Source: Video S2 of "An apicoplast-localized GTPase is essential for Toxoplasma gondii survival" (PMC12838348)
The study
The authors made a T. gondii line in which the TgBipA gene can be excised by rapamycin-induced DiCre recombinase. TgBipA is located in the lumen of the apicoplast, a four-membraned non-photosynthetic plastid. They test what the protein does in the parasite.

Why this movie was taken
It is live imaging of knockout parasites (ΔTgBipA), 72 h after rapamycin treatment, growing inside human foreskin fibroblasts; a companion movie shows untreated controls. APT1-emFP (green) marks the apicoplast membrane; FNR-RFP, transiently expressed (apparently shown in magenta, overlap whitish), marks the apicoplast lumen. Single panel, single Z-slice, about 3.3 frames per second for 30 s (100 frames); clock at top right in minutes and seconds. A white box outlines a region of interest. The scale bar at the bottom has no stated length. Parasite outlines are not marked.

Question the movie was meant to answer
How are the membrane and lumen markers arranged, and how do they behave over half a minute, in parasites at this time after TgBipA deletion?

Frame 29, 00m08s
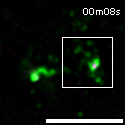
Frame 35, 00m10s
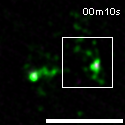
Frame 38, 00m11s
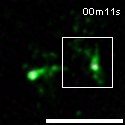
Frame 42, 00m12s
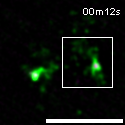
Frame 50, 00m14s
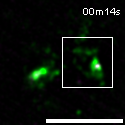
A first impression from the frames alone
FNR-poor APT1 arm repeatedly beads, thins and rejoins without releasing its beads. Seen: a wavy APT1 strand persists on the body over many frames (26-36), looks like a stub plus separate piece (37-38), then reads as a forked arm (40-46). It later condenses to a bulb (83-85), tapers (88), becomes two beads (89-91), a wedge with an outlying bead (94-97), and a continuous bent strand (100). FNR is not detectable along it. Inference: this looks like reversible pearling of a low-tension or over-long membrane tubule, perhaps outer plastid membrane without stroma. Completed vesicle budding fits less well. If so, some 'APT1 vesicles' in this mutant may be parts of a beaded tubule that look separate in one slice. Alternatives: aligned vesicles, or a smooth tubule undulating through focus.

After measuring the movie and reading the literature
Shape-shifting membrane arm on a failing parasite plastid
In one Toxoplasma parasite losing its plastid (the apicoplast), a strand of plastid-membrane protein without detectable plastid contents stayed joined to the organelle for about 3.5 seconds and at other times looked like separate beads, but a single blurred plane cannot show whether it is one tube or a chain of vesicles.

The apicoplast is a four-membraned plastid. Here its membrane protein APT1 is green and a lumen protein, FNR, is magenta. The first reader saw an FNR-poor APT1 arm that beads and rejoins on the body outside the box, and suggested reversible pearling of a membrane tubule. What decides that, membrane continuity and exchange between body and beads, cannot be tested in this file.

Much of the description holds, for one arm region in one movie. In 11 of 11 frames (26-36) a zig-zag strand joined to the body reaches 1.3-1.8 µm; on a fixed-position measure the run is 12 frames, and every other run is 1-4 frames. Simulated random puncta reach that far in only 4-5% of images, so this was an ordered structure. In frames 37-41 it reads as a stub plus a separate piece. Late on, a bulb gives way to two beads, an outlying bead and a bent strand. FNR on the arm is essentially at background (1.5-2.0 against about 1.2; comparable body pixels average 22).

Other parts fail. Frames 51-79 are haze and short stubs, so the early and late arms cannot be linked. Beads cannot be followed, so "without releasing" is untested, and the flank changes as fast as the nearby vesicle cloud. There are at most two rejoinings. Separate blurred dots alone predict the gap signal in 3 of 4 beaded frames, and also fit the joined strand in 3 of 3 frames: at about 235 nm resolution a row of vesicles and a tube look alike.

Nor is the knockout shown to be the cause. In the control, a much fainter APT1 knob on one of two apicoplasts lengthens, necks, separates, touches again and stays apart. Brightness was raised in the knockout, so frequencies cannot be compared.

I favour vesicles or short tubules, sometimes in a chain, beside the plastid and moving through focus. A smooth lumen-free tubule is close behind; pearling is possible but weakly supported. The source paper describes this movie as disordered APT1 with accumulated vesicles and places newly made APT1 in them. Fixed-cell papers describe lumen-poor vesicles and tubules, and the same lab filmed branching apicoplasts during division. What is left as new is one live example of a lumen-poor arm alternating between joined and beaded. The practical point is a caution about counting vesicles in single planes.

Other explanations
1. Smooth thin apicoplast membrane tubule waving through focus. About 33%. For: 12-frame joined run, unlikely for random puncta; arms on both bodies; focus loss. Against: distinct bright beads in frames 89-92 need folds or focus crossings; no volume data.

2. Reversible pearling of one outer-membrane tubule (first reader). About 10%. For: strand, gap and strand, and bulb, beads and strand, occur at the same flank; frame 39 has gap signal above the dots-only prediction (43 against 30). Against: no excess in the other 3 of 4 beaded frames; no regular spacing followed; identity breaks at frames 51-79; only 2 transitions.

3. ER tubule rich in APT1 beside the body. About 7%. For: APT1 is seen in ER in some cells. Against: much brighter than a diffuse ER pattern; no ER marker here.

4. Noise, compression or deconvolution alone. About 2%. Against: 80-255 levels on a dark field, persisting across frames. Deconvolution may exaggerate beads.

The percentages are judgement.

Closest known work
Nearest: PMC10653800 (opened; same lab, live TgAPT1-EmGFP). Elongating apicoplasts extend, retract, bend and form moving branches within about 2 min, dependent on actin and TgMyoF; interphase ones are described as static. Same: marker and fast-changing arms. Different: branching is also shown with FNR-RFP, so those branches contain lumen; no knockout. Left as new: one live example of an arm with FNR at background, alternating between joined and beaded within seconds.

PMC4219833 (opened): APT1, ATrx1 and FtsH1 mark "apparent vesicles and tubules" largely without luminal marker, persisting without a plastid. Same: lumen-free vesicles/tubules by the plastid. Different: fixed cells. It cites Karnataki et al. 2007 on APT1, which the open search did not find.

PMC3040667 (opened): outer-membrane proteins on vesicles or tubules near elongating plastids, diffuse around the plastid when PI3P function is disturbed. Different: fixed for APT1, other perturbation.

Not opened, openings only: PMC13627768 (mitochondrial pearling); PMC10726010 and PMC5995270 (plant stromules).

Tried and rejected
1. Tracking one arm through all frames: fails at 51-79.
2. Raw lag correlation made the arm look more persistent than the cloud (0.71 against 0.25 at lag 20), but empty background did too; with the temporal mean removed the difference vanished.
3. First Gaussian fit of the saturated bulb had a strongly negative baseline; refitted without offset.
4. Flank brightness as a conservation test: roughly flat over 83-100 (12.4-16.1 thousand) but uninformative after saturation and histogram matching.
5. Reach compared with control at the same grey threshold (control boxed 6 px, 72 h left body 17 px at 60/255): not a frequency test, because the knockout display was brightened.
6. Gap signal as proof of a neck: dots-only blur explains 3 of 4 frames.
7. Purely random puncta as the whole explanation: 4-5% per single image against a 12-frame run, so weakened; an ordered chain is not excluded. The simulation had no time dimension.

